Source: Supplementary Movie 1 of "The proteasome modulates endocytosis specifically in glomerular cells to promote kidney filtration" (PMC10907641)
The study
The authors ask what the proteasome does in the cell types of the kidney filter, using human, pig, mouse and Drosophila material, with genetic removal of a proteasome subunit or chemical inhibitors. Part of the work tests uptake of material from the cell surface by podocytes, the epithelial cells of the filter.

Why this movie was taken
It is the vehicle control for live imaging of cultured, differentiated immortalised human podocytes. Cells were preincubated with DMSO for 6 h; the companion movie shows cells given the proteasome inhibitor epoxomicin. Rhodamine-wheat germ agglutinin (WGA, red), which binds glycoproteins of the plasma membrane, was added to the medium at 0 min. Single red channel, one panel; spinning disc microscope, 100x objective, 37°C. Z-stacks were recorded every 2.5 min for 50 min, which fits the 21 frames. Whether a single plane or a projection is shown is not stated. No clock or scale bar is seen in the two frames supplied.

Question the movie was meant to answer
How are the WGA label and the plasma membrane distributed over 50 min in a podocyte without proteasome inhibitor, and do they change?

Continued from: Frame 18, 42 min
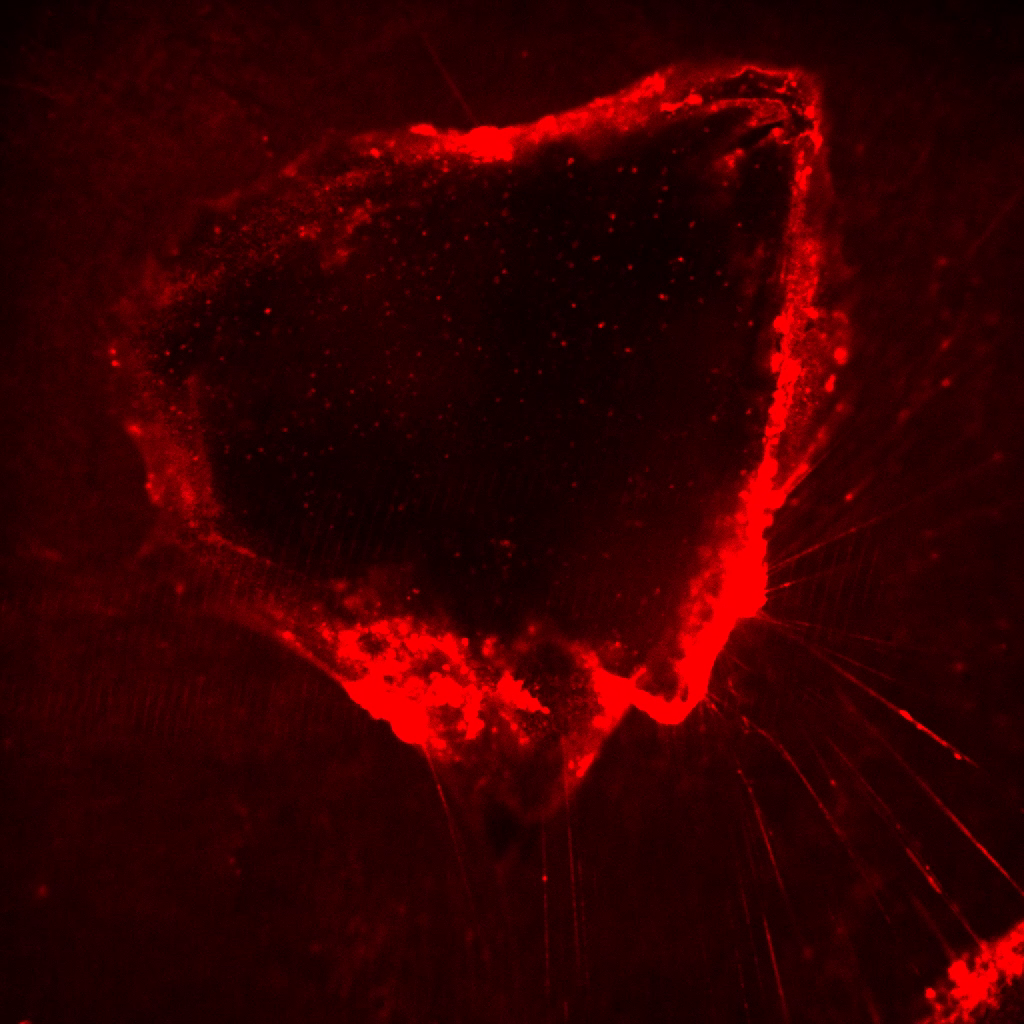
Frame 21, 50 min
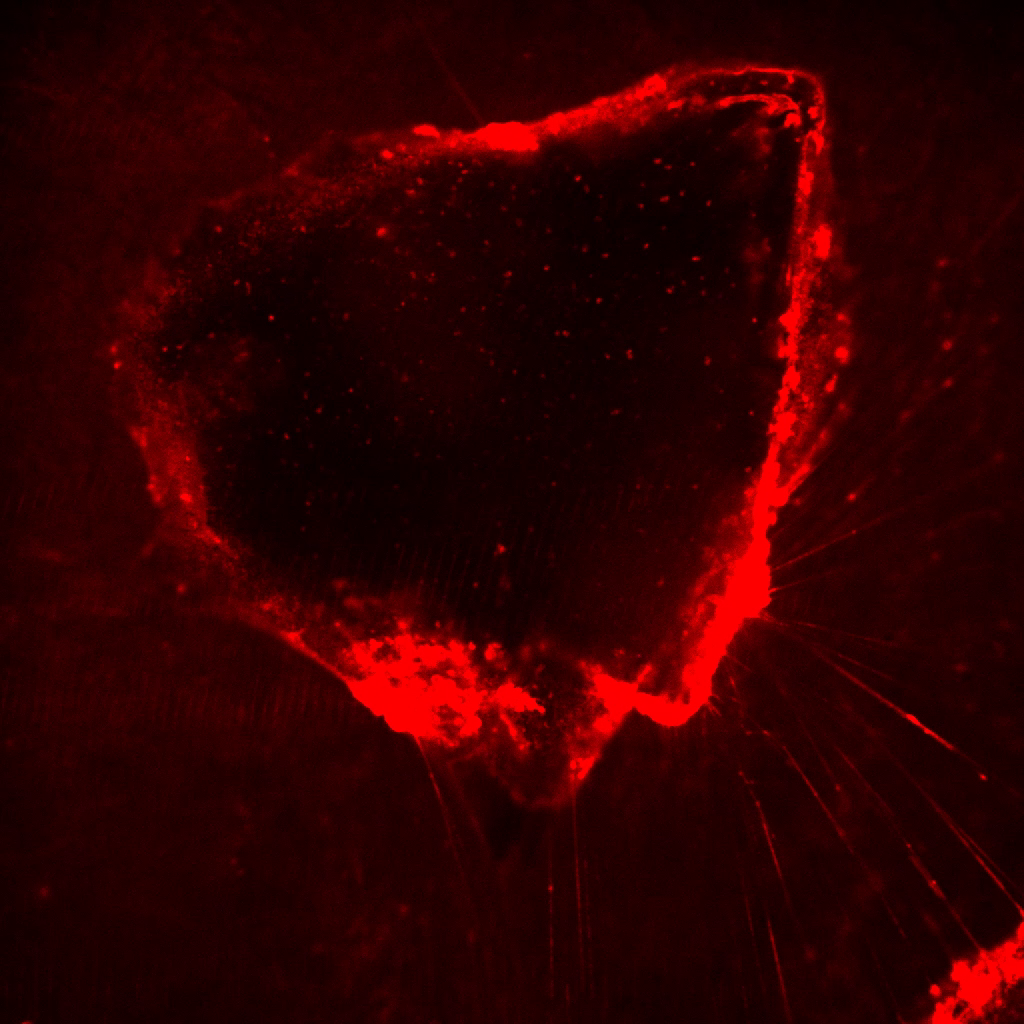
The podocyte is now nearly settled: its stump and outline hold while surface membrane keeps compacting. On the opposite flank, gaps in the WGA-labelled web gradually fill and the lower edge blunts slightly, which fits weak residual contraction packing folds together. At the lamellar corner, the several ridges resolve by 50 min into a smooth outer rim and an inner arc, probably as buckled membrane rearranges. The inner lamellar patch thins without forward spreading.

Retraction fibres stay anchored, but a bead on one moves steadily outward, so membrane can shift along a fibre whose line hardly changes.

Cell-body puncta become slightly fewer, and the brightest of them brighter, while a loose group above the stump condenses into a bright spot. This fits endosomes clustering or fusing, though nothing here marks their identity. About four in five still change position between frames. After 50 min, WGA-labelled glycoproteins remain mostly peripheral and redistributed by retraction, with a smaller share probably taken up into mobile vesicles.

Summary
Podocytes carry a glycocalyx rich in sialic acid, which WGA labels. The labelled glycoproteins can then be carried by membrane flow, folding or endocytosis. At 0 min, the lectin marks the polarised podocyte's ruffled lamella, concave flanks and side fibres, while its body stays dark. By 8 min, the flanks are densely labelled, the lamella looks smoother and faint puncta dot the body; a focal change by 3 min probably contributes to the smoother lamella.

The stalk withdraws to a pointed tip by 16 min and collapses to a rounded stump by 18 min, probably because its adhesions failed under actomyosin tension. WGA-labelled membrane compacts in the stump and its basal folds. Shortening slows after 21 min and has nearly stopped by 26 min.

From about 24 min, the opposite flank's lower tip recedes slowly, and between 26 and 34 min label leaves its lamellar end as the flank condenses. Meanwhile, the lamellar corner separates into folds, leaving a rim and inner arc by 50 min. In the central body, puncta rise from a handful at 3 min to about 90 by 18 min, then level off; by 50 min they are slightly fewer and the brightest are brighter. The lamella never clearly advances.

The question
The distribution changes clearly. In this control podocyte, WGA-labelled membrane is mainly peripheral from 0 to 50 min, but moves from ruffles and flanks (0 min) into stump folds (18 min), then dense flank masses and corner folds (34 and 50 min). Label weakens along parts of the lamellar margin far from the side fibres while it condenses elsewhere. The 16 and 18 min frames show retraction best.

Uptake is likely but smaller than this surface rearrangement. Before WGA, the frame shows only a few interior spots; afterwards puncta accumulate steadily, and at least three quarters change position between frames while many substrate spots stay put. Mobile spots in the surface membrane remain possible. The signal outside the cell falls to about a third, probably from bleaching or loss of free lectin, and the brightest membrane is saturated, so total surface loss cannot be measured. The persistently dark body suggests that the image omits much of the upper membrane, as a plane near the base would.

In the companion epoxomicin movie, the outline changes less and about half of the interior spots hold their place between later frames, against about a fifth here. That agrees with less membrane movement after proteasome inhibition, but one cell each cannot establish it.

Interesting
1. The tail collapses abruptly by 18 min without visible lamellar advance. This could be spontaneous migration, or a response to light or to glycoprotein crosslinking by multivalent WGA, which slightly altered migration in another cell line (PMC6389894). I am confident of the retraction, but not its cause. Test it with unlabelled cells, lower light, an inert membrane dye, and actin and paxillin reporters with or without myosin inhibition.

2. Several side fibres reach towards a neighbouring labelled cell, and a bead on one moves outward between 29 and 50 min. The fibres may be retraction fibres or bridges between cells. The beads may be migrasomes, vesicles that grow on retraction fibres and bind WGA more strongly than the fibre itself (PMC6389894), or simply membrane swellings. The bead's shift is clear, but its identity and any transport are uncertain. A tetraspanin-4 reporter, correlative electron microscopy and differently labelled neighbours would distinguish these.

3. Membrane condenses into persistent flank and corner folds, while the number of body puncta levels off at 18 min. The cell may store excess surface after contraction, with endocytosis removing it slowly and recycling or fusion limiting vesicle number. Folding is likely; storage and this balance are speculative. Full three-dimensional stacks, Rab5 and LAMP1 markers, surface-label quenching, dynamin inhibition and a later hypotonic stretch could test it.

